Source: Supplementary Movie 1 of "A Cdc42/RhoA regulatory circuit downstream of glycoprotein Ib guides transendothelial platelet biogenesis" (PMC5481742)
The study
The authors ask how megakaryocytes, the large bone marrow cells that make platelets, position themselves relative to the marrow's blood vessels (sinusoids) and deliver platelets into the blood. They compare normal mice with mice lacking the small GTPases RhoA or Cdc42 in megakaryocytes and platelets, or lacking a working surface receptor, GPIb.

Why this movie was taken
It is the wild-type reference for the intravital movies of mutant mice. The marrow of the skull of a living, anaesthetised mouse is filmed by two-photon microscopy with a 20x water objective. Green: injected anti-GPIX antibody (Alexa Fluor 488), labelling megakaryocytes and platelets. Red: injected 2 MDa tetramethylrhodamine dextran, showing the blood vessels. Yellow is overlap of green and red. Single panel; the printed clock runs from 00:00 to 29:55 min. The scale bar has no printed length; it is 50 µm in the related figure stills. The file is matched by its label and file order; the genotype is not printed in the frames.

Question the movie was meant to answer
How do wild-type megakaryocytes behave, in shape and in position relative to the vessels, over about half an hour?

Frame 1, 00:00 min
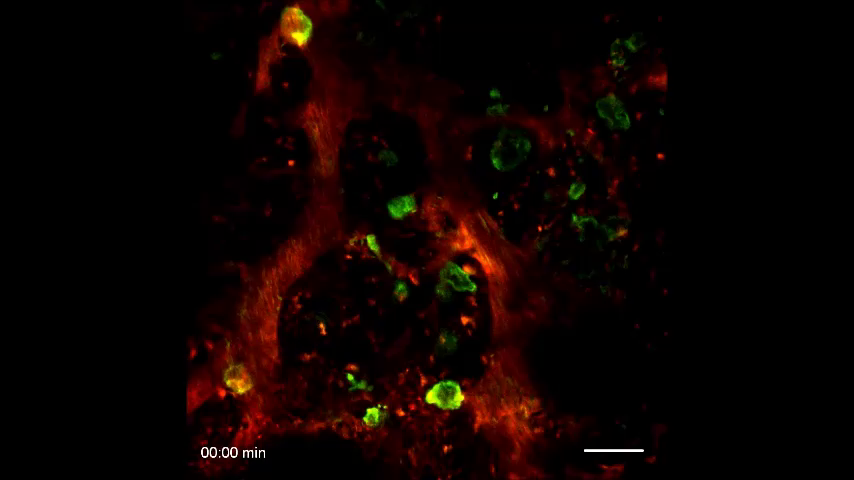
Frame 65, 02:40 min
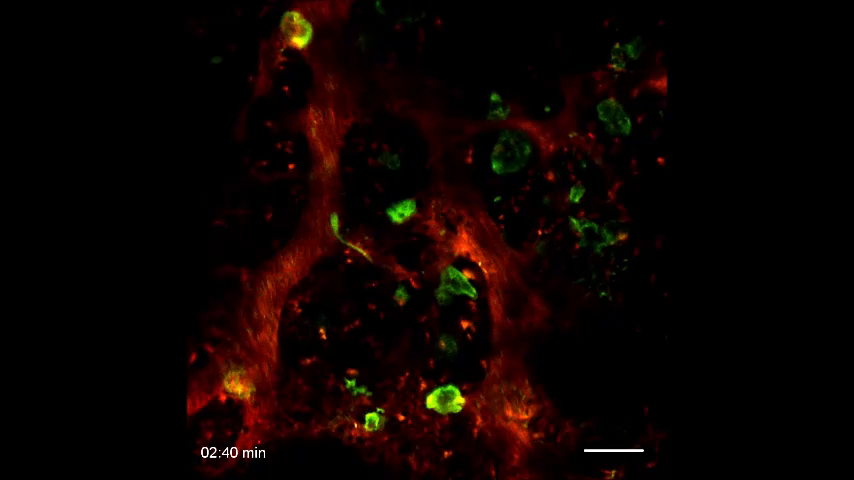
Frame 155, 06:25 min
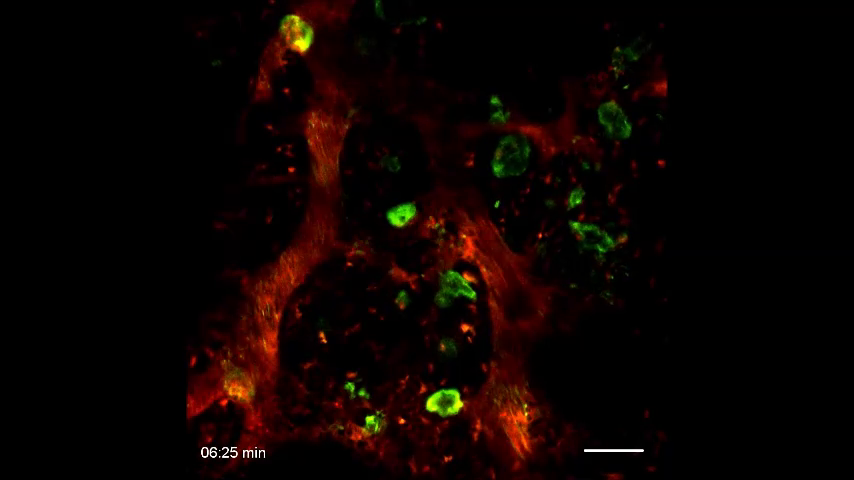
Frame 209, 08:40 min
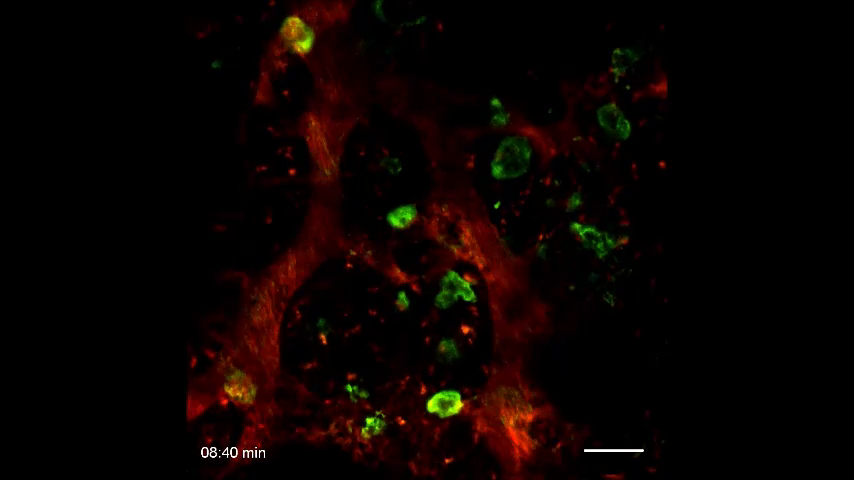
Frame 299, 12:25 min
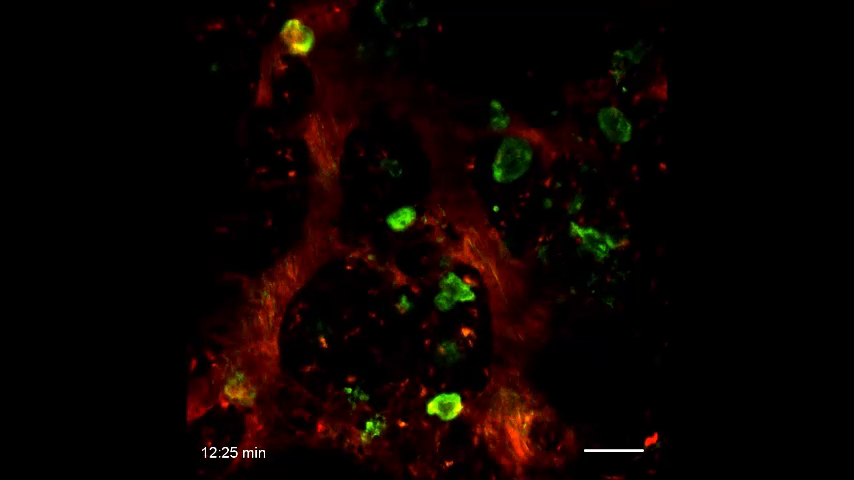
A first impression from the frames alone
One small channel repeatedly delivers GPIX-labelled strands, always in the same direction and in separate episodes. Seen: a tailed body (00:00-03:30), a beaded strand that breaks into pieces (12:25-16:10), a third strand (17:00-25:00) and a last one (25:30-28:40) all occupy the same narrow channel and move toward the same sinusoid, with quiet gaps between. Established: megakaryocytes can shed proplatelets into marrow vessels. Inference: an unseen upstream megakaryocyte may release proplatelets in bursts, or the narrow vessel may slow, align and stretch platelets or fragments arriving from elsewhere. The parent is never visible.

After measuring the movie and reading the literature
One small vessel repeatedly carries platelet-forming strands
In living mouse skull marrow, four platelet-forming strands crept one after another through the same small vessel towards a larger one within half an hour, and at least two of them came from further upstream, where their source could not be seen.

What cannot be tested comes first: no z-stack or second wild-type movie exists, so the source of the strands and whether other wild-type vessels behave alike stay open.

Megakaryocytes push cytoplasm into marrow sinusoids, where flow draws it out into platelet-forming strands. The first reader saw one small vessel deliver such strands repeatedly, always one way, in separate episodes.

The repeat and the direction hold. After drift correction I count four strands, and all four move forward through the channel; two are followed without a break to the end of the sinusoid wall path. The first is a thick tailed body at about 13 um/min, the second a beaded pair, the third creeps, and the last passes at 25-28.5 min (scale bar assumed 50 um). Forward motion dominates the strong signal, although a static spot and some weak windows do not favour it. Six other paths show nothing as strong, but they are not matched for size, and one faint slow track does occur along the right sinusoid wall.

The "separate episodes" hold poorly. One of three intervals is clearly quiet, from 4.5 to about 11 min; the others are dips or depend on threshold.

The source is the weak point. None of the four strands joins a visible cell. Extending the kymograph upstream shows that the third and last strands arrive as faint tracks from 15-20 px further back, and green lies upstream of the first as well. The nearby bright megakaryocyte is not an in-plane source. So the strands are not shown to begin at the channel; they pass along it.

I still favour proplatelets from one or more upstream megakaryocytes, out of plane (about 62%), because of the head, neck, beads and slow speed. The strong rival (about 30%) is that the channel slows fragments released elsewhere. A slow body in the right sinusoid shortly before the third strand fits that rival, but no link was traced. Burst-like release by one cell is untested.

In the other movies a repeat is clear in one of five, a RhoA-deficient mouse.

The paper shows the first strand in Fig. 3d and calls it proplatelet formation, and gives pooled rates in Fig. 4g and Supplementary Fig. 6a; I found no mention of the later strands. Brown et al. saw megakaryocytes with several protrusions, live and in sections. What is left as new is small: a description of four successive strands along one small vessel in half an hour.

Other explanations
1) Fragments released elsewhere pass through, and this narrow channel slows, aligns or snags them: about 30%. For: E3 and E5 come from upstream; E3 lingers for minutes; a slow body creeps along the right sinusoid wall shortly before E3 (14-16.7 min), and the paper's outline joins the two sinusoids through this channel. Against: no path from that body to E3 was traced.
2) Chance rows of circulating platelets, about 3%. Against: continuous neck in E1, shapes lasting minutes, micrometre-per-minute speed.
3) Slow focus drift bringing static strands in and out of view, about 4% as the whole account, though it may alter brightness. Against: beads translate.
4) Wall-crawling platelets or labelled leukocytes, about 1%. Against: E1 elongates and breaks.
Several parents sharing one route fits the best explanation and cannot be separated from one parent.

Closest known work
Nearest: PMC6211653 (opened; Brown 2018). Megakaryocyte extensions protrude and retract in a sinusoid over 20 min; 52% of intravasating megakaryocytes had more than one protrusion, up to four. Same: several outputs at one vessel. Differs: mostly simultaneous, with the parent seen. Left as new here: only a description of four successive strands through one small vessel in 30 min, source unseen.
PMC5481742 (opened, source): reports E1; does not describe the later strands.
PMC11254756 (opened; 2024): platelet-producing megakaryocytes vanish within hours; not resolved strand by strand in the passages read.
PMC8063926, PMC10572188 (abstract openings only): wall crossing and fetal budding; no repeated strands mentioned.

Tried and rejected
Spliced frames and stage drift rejected as causes of the motion. My own first reading, that strands start at one short stretch of channel, was tested with extended upstream kymographs and withdrawn. Nearby bright megakaryocyte as in-plane source: not supported. "No slow track elsewhere in the field" withdrawn because of the right-sinusoid track. Regular periodicity not claimed; four strands are too few.

